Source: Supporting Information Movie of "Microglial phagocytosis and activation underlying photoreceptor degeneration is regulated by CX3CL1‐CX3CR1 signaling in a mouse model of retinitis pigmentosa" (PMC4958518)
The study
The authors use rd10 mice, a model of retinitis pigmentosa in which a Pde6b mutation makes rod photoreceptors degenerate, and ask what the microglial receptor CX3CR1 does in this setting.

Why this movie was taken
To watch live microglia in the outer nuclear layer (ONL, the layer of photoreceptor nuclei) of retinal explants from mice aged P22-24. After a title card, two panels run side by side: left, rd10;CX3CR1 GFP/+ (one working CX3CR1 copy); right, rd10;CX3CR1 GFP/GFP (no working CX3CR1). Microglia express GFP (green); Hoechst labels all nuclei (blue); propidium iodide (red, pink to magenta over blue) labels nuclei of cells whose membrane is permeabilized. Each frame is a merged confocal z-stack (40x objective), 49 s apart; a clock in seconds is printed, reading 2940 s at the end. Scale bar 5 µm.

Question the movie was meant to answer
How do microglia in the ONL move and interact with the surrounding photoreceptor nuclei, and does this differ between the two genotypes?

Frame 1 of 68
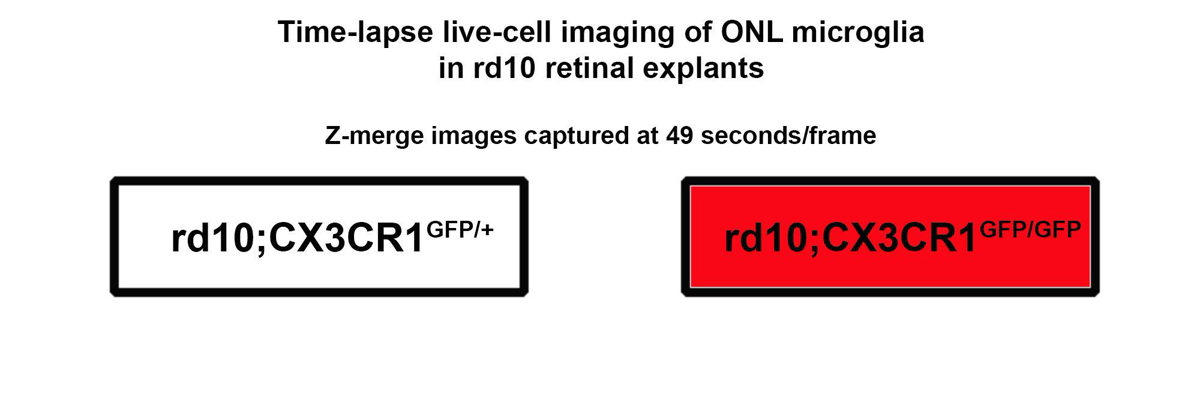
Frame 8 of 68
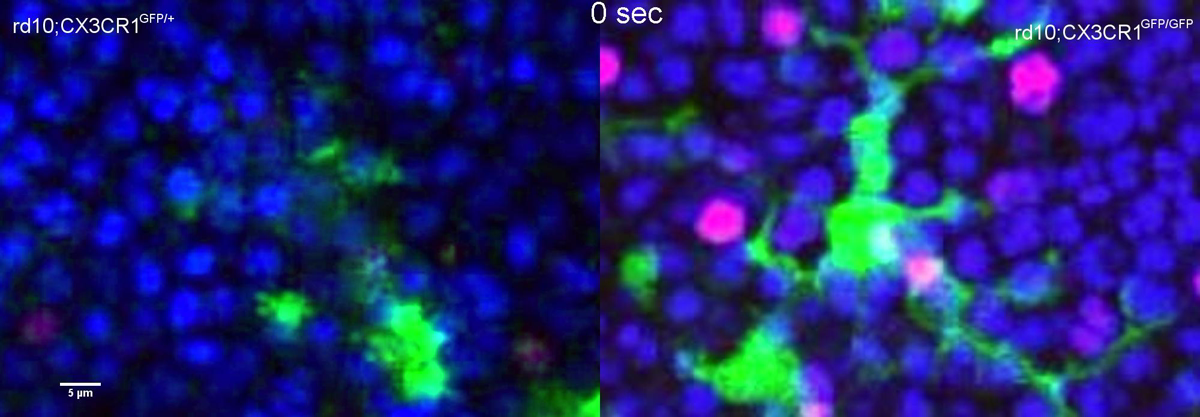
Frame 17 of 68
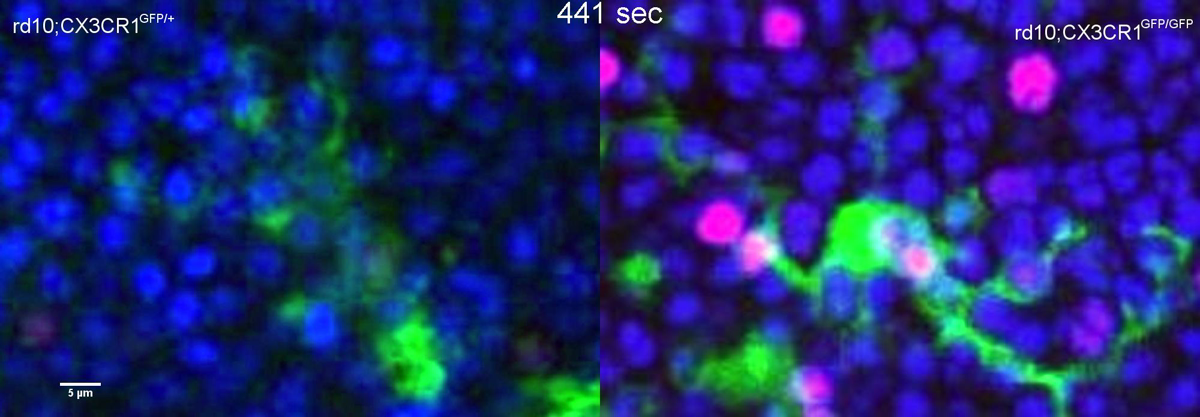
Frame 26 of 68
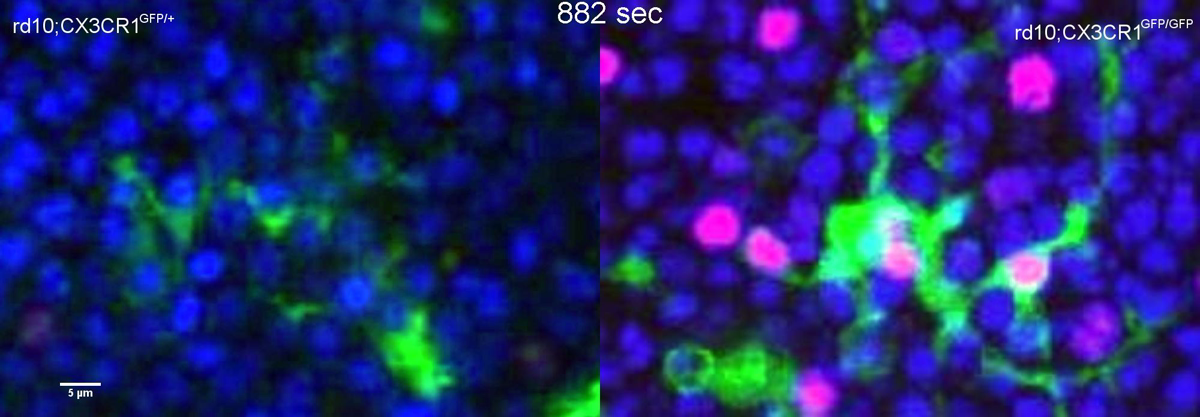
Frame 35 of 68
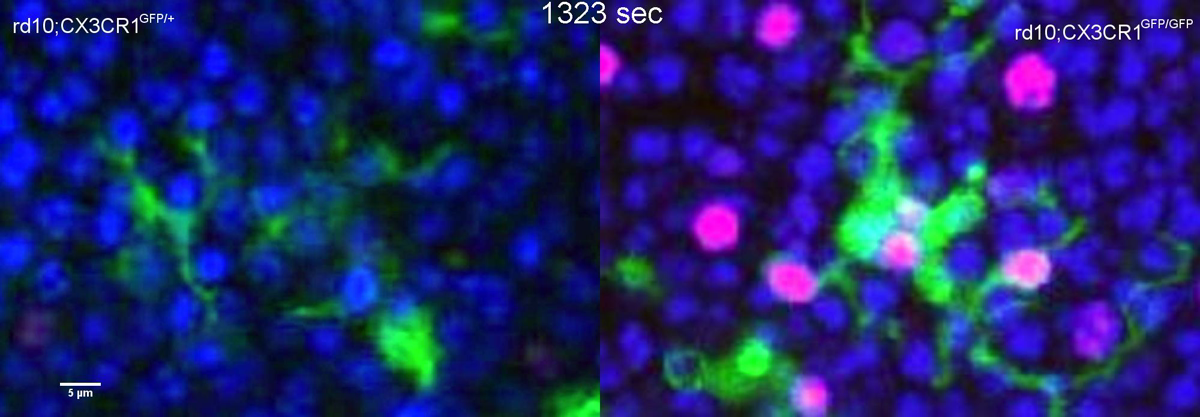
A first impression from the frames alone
The only two clearly new PI-bright nuclei both lie on processes of one microglion, within minutes of each other. Seen: among many PI-negative nuclei, two become PI-bright: one at a process tip from about 294 s, the other inside a GFP ring from 441 s, full by 588 s. They lie on opposite sides of one null microglion, roughly 30 µm apart. No further clear conversion is seen in the remaining ~39 min. The notes treat the two events separately and do not stress how close they are in time or that both are at contacts. Known: microglia can engulf living rods. Inference: contact may trigger or speed membrane failure, possibly through a brief cell-wide microglial state. Alternatives: the cell chose rods already failing, early handling or light stress, or a dead nucleus entering the stack at the process tip.

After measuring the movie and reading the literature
Two rods turn leaky on one microglia cell
In one retina lacking CX3CR1, the only two rod nuclei seen to take up a membrane-leak dye abruptly were both touching the same microglia cell, about two and a half minutes apart; leakage after being swallowed is already described in the source paper, and the shared timing of a single pair could be chance.

What could not be tested comes first: there are no z-stacks, no second movie and no microglia-depleted or phagocytosis-blocked control, so whether contact causes the leak, or the cell enters a brief state, is untested.

What is seen is narrow and real. In one CX3CR1-null field, 2 of 2 abrupt new PI-bright nuclei belong to one microglion. The left turns bright from 294 s, the right from 441 s, about 34 µm apart, and both are drawn to the soma. A search of the whole panel recovers these two and finds no other abrupt conversion among some 55 PI-negative nuclei.

The right event is secure. Hoechst stays flat, GFP closes around the nucleus at f13, and PI enters four frames later. It is the example in Fig 3D. The left event is probably also a conversion: for six frames the site is Hoechst-bright, GFP-covered and PI-low before red jumps. But Hoechst area grows with PI and one blue object resolves into two, so a dead nucleus pulled into the stack remains possible. A clear GFP ring before PI is therefore shown in 1 of 2 events.

Several measurements speak against the stronger reading. Two random onsets fall this close about 10% of the time. Depending on threshold, 9-72% of PI-negative nuclei are partly wrapped by GFP in the same period, 26-56% at the middle settings, so contact at both sites is only weakly surprising, except at the strictest settings. A nucleus beside a different microglion, already PI-positive, brightens from 127 to 251 in the same early period, and a half-stained nucleus brightens slowly throughout. A third nucleus arrowed in Fig 3C as a phagosome of the same cell shows no PI. Bright nuclei without a GFP ring exist from the start. Start-up stress is weakened but not removed, since Fig 3D times run 343 s ahead of the movie clock by visual match.

The main biology is in print. The source says engulfed rods at times become PI-positive inside the phagosome and arrows both these nuclei; its rate difference is not significant. Zhao 2015 reports 36 of 37 engulfed rods PI-negative, with PI later. What is left as new is one overlapping pair on opposite arms, which contrasts with sequential uptake in zebrafish but measures leakage, not capture. I claim order at one nucleus, association at two, and no cause.

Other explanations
1. Left nucleus was already PI-positive and was pulled into the stack. For: Hoechst area and PI rise together, one blue object becomes two. Against: Hoechst-bright, PI-low, GFP-covered signal at the same site for six frames before; the persisting blue neighbour could supply part of it. About 0.3 for the left event.
2. Brief cell-wide state triggers both. For: same cell, 147 s apart. Against: one pair only; timing chance about 0.10; a third nucleus arrowed in Fig 3C as a phagosome of the same cell shows no PI at its site (red 31-57 in all sampled frames; fixed position, so later frames may sample another nucleus); a nucleus beside another microglion brightens in the same period. About 0.06.
3. Rods already failing were chosen. PI cannot show earlier stages; rd10 rods are sick. Not excluded, overlaps with the best reading. About 0.25.
4. Start-up light or handling stress. For: both onsets in the first 10 frames, and the bottom nucleus also brightens early. Against: Fig 3D times are 343 s ahead of the movie clock by visual match (441/833/2401 s = f10/f18/f50), and no PI-negative nucleus away from GFP turned bright abruptly. About 0.12.
5. Splice, compression or display artefact: under 0.02.

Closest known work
PMC4958518 (source, opened): same cell, both nuclei arrowed, right one is its worked example. Left over: the interval between the two and the panel-wide count.
PMC4568951 (Zhao 2015, opened): nearest independent result; rd10, CX3CR1 GFP/+, 36/37 engulfed rods PI-negative, PI later in the phagosome; one microglion engulfing one soma while probing others. No paired PI onset in the passages read.
PMC9674339 (Moller 2022, opened): zebrafish microglia engulf one apoptotic neuron at a time; simultaneous uptake at two branches occasionally with doubled centrosomes. Differs in animal, target and step scored (closure, not leakage).
PMC4336556, PMC3481398 (search openings only, not opened): microglia killing viable neurons by phagocytosis.

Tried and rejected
Hoechst area balance at the left site: undecided, because the known in-place event rises equally (1266 to about 1770 px). First fixed ROI at the left tip was off centre and exaggerated the Hoechst rise; replaced. 'track0 bright' ROI in a check was misplaced and 'soma dim' trace lost its nucleus; neither used. In a check one 'halo control' point (45 degrees) fell on the left site itself and is not a control. GFP-ring score at the left site saturates on the solid tip. The 343 s offset rests on a visual match of three Fig 3D panels; no figure file was available for registration. Contact base rate depends strongly on threshold (9-72%, lower at stricter threshold).

